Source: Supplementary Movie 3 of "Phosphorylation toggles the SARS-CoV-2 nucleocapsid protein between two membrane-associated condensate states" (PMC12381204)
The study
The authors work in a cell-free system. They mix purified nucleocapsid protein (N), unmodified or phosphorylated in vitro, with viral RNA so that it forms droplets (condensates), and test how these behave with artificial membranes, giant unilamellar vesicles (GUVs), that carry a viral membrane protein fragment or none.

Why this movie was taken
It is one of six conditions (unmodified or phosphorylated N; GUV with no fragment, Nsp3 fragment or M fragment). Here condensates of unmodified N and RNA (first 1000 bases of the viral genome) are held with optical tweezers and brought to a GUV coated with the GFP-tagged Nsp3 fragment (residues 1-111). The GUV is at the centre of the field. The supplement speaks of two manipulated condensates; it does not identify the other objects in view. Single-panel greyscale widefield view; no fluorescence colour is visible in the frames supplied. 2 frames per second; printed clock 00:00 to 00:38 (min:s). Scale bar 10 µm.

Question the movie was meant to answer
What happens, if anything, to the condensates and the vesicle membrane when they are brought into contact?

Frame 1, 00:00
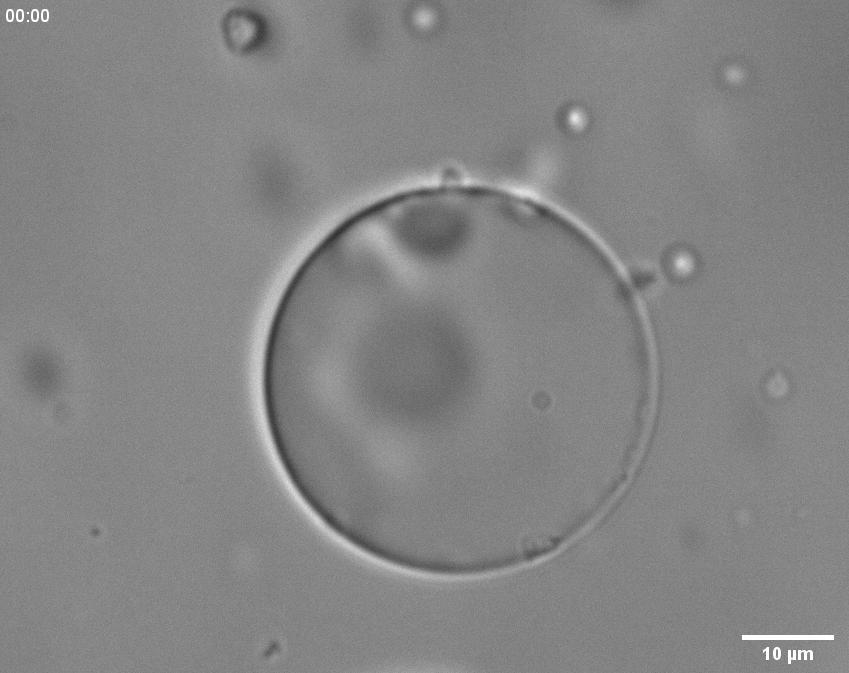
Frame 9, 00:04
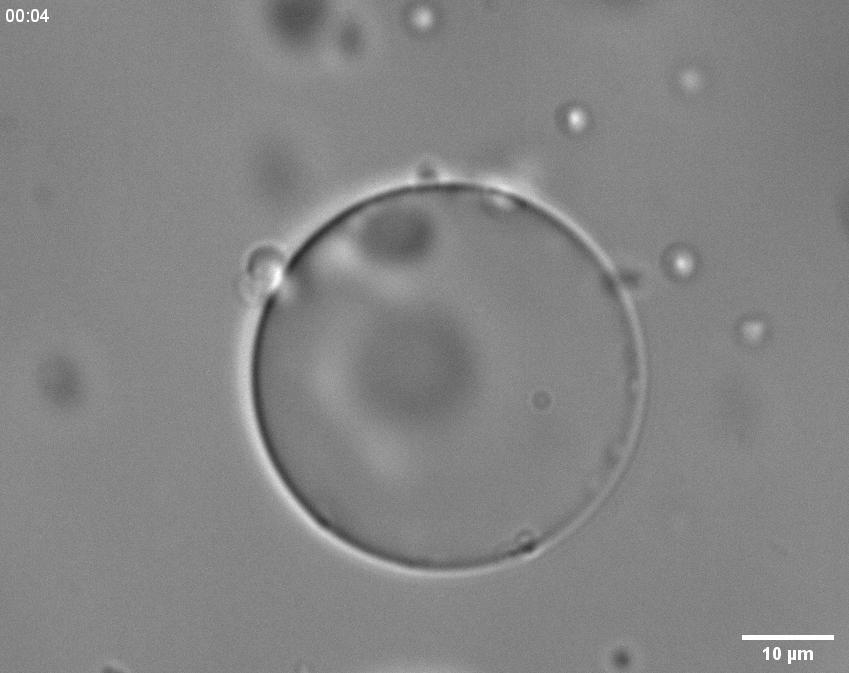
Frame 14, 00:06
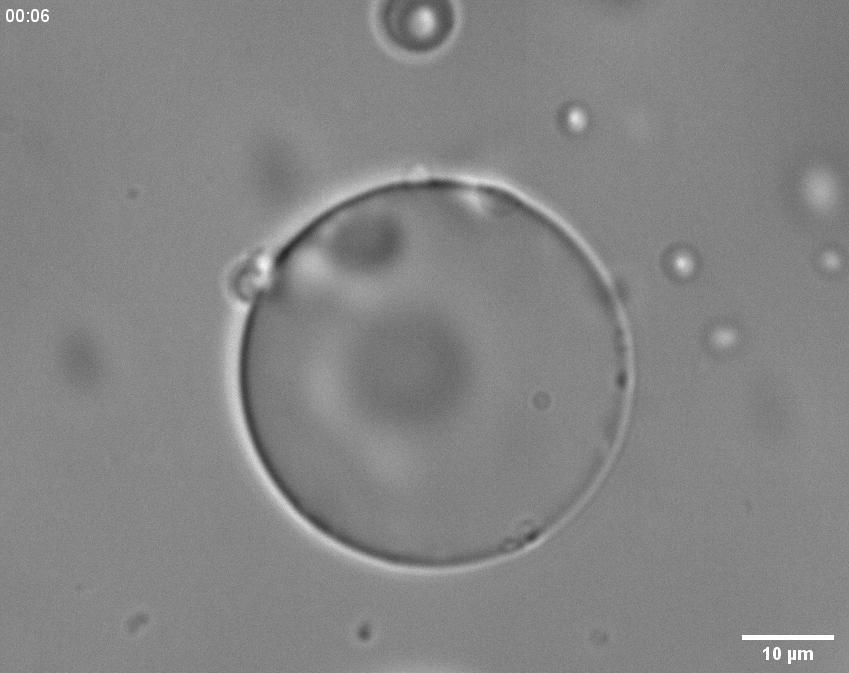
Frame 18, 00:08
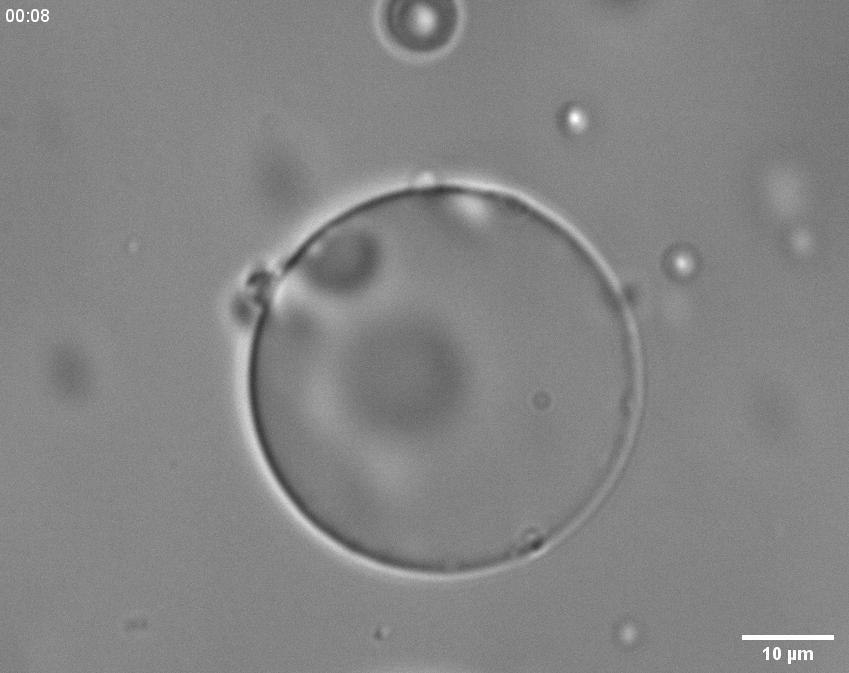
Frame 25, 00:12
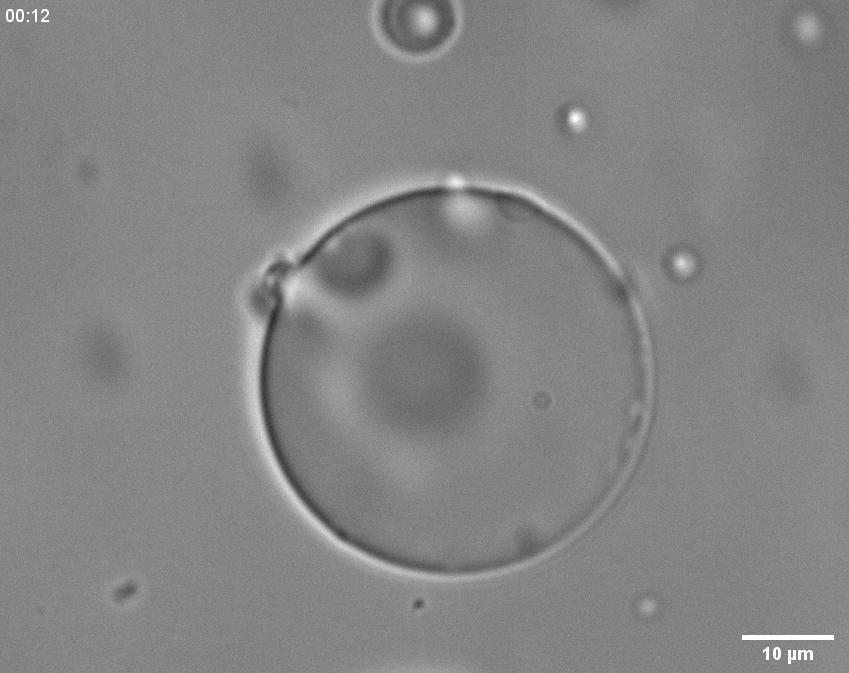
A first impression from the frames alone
Out-of-focus bodies travel along the vesicle toward the first contact while equatorial marks hardly move. The notes never mention these bodies. In the frames, the smaller dark body starts near the top at 00:00. Over roughly 00:03-00:09 it shifts several micrometres (about 7-8 µm by eye, around 30° about the vesicle centre) toward the flank where the first pair has landed. It then stays there with the GUV once the tugging stops. A bright patch under the top membrane shifts the same way by a smaller angle. The in-focus top, right and bottom marks change by only a few degrees, and the large central body stays near the centre. Rigid turning about the optical axis should move all marks by a similar angle. Inference: these may be condensates or small vesicles bound above or below the equator, carried by membrane surface flow set up when the pair was dragged. They could also be pulled by the defocused part of the trap, or joined to the pair. In a fluid membrane, a locally dragged inclusion is known to drive recirculating lipid flow. The later slip of contacts may be the same process.

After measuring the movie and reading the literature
Blurred body moves along a tugged vesicle
In one movie, a blurred object moves about 9 µm along an artificial vesicle while attached protein droplets are tugged, but outline marks that seem to stay still also change focus, so three-dimensional turning, membrane shear and pull by the laser trap cannot be told apart.

What cannot be settled comes first: there is no empty-trap run, no depth imaging and no lipid tracer, so the cause is untested, and the evidence is one vesicle in one movie.

The motion itself is real. With the vesicle fitted to half a pixel in every frame, the smaller dark body turns from about 98° to 132° between frames 1 and 22, an arc of 9.3 µm, and a bright patch turns about 14° the same way. A large central body moves about 2 µm and is partly fixed in the laboratory frame. Simple turning about the viewing axis misses the dark body by 7-8 µm and is rejected.

The comparison with still outline marks is misleading. A mark on the outline that moves toward or away from the viewer keeps its angle and blurs. All three marks tested did change focus, the top dot by frames 11-13, the right mark by 15-17, the bottom mark only after 23, while the outline stayed equally sharp. A tilt about an in-plane axis near the bottom mark fits the dark body and two marks within 1 µm at frames 12-14. I therefore favour partial three-dimensional turning with added membrane shear, at about 40%.

Several measurements go against it. The fit is flexible and was chosen after seeing the data. The bright patch is fitted better by plain optical-axis turning. Residuals later reach 1.6-2.5 µm. The right mark hardly moves inward and partly regains contrast while the dark body stays put. The central body does not shift as a bound polar object should.

The first reader's flow idea also has difficulties. About 1.5 µm of the travel came before contact, and after contact the body travelled 7.8 µm while the pair's visible net travel was 3.0 µm. In its favour, steps were larger while the vesicle was pulled aside (r = -0.59). Attraction to the defocused trap is equally possible: the body closes on the pair and stops.

Moving bodies appear in two of five other movies, a dark core in Movie 4 and an internal ring in Movie 5, but the tilt was tested in neither. In the source paper, Fig. 2 and the passages searched do not discuss it. Force-driven flow of vesicle membranes is known: an alga inside a liposome produced a mapped four-vortex flow. What is left is one uncontrolled instance with tweezer-held condensates, useful mainly as a caution for such assays.

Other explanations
1. Membrane surface flow alone, driven by the dragged pair (about 20%). For: tug correlation r = -0.59; differential motion remains after the 3D fit. Against: body travels 7.8 µm after contact, the pair's in-plane net travel is 3.0 µm (maximum 4.5 µm); a passive tracer should not outrun one translating driver (inference). Out-of-plane pair travel or a spinning pair could escape this. Step correlation with the pair is only r = 0.46, with the bright patch r = 0.34.
2. Attraction of the body by the defocused trap beam (about 20%). For: drift starts before contact; body closes on the pair from 15.4 to about 9.6 µm projected and stops; the authors' reply invokes tweezer attraction in droplet binding. Against: does not explain focus changes of 3 of 3 outline marks. Untested: no empty trap.
3. Loose body on the chamber floor beside the GUV (about 10%). For: constant projected radius. Against: follows individual tugs (frames 17-18) and ends about 8 µm from its initial lab position.
4. Rigid 3D rotation alone (about 5%): good early, poor late.
5. Rejected: rigid turning about the optical axis (7-8 µm residual on the dark body); whole-GUV focus drift (gradient and radius constant). Remaining 5%: other.

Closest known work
Nearest opened: PMC13333194 (Chlamylipo; passages). Tracked membrane domains on a liposome with a swimming alga inside; four-vortex flow matched a two-point-force model on a viscous spherical membrane. Same: local force moves surface markers on a vesicle. Different: internal driver, many tracers, no condensates or tweezers. Left as new: at most one uncontrolled instance with tweezer-held condensates.
PMC12931262 (abstract only, a check, not opened): magnetic particle inside a vesicle causes local membrane slip.
PMC13256346 (passages opened): theory of condensate migration with mobile tethers; energy-driven, no dragging.
PMC12381204 (source, passages opened): same movie, effect not found in text searched.

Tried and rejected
Optical-axis rotation and whole-GUV defocus rejected. First 3D fit forced marks onto the outline; repeated with measured radii. A five-mark fit including the central body failed for every model (largest residuals 5-7 µm). Fine-texture tracks at 230° and 343° (minimum match 0.42, 0.22) were not used; the top-dot track is also weak (0.37) because the dot dissolves. Movie 5 as visible positive case of common turning: in frames about 201-221 three radial bands turn the same way by about 12-25° per kept step, mostly within 5° of each other, with modest match scores (0.35-0.84). Movie 4 bottom-mark tracking is weak late (0.13), so only frames 51-121 are used; Movie 5 ring tracking has weak matches (0.20). Scale of Movie 4 is by eye, because bar detection returned nothing.

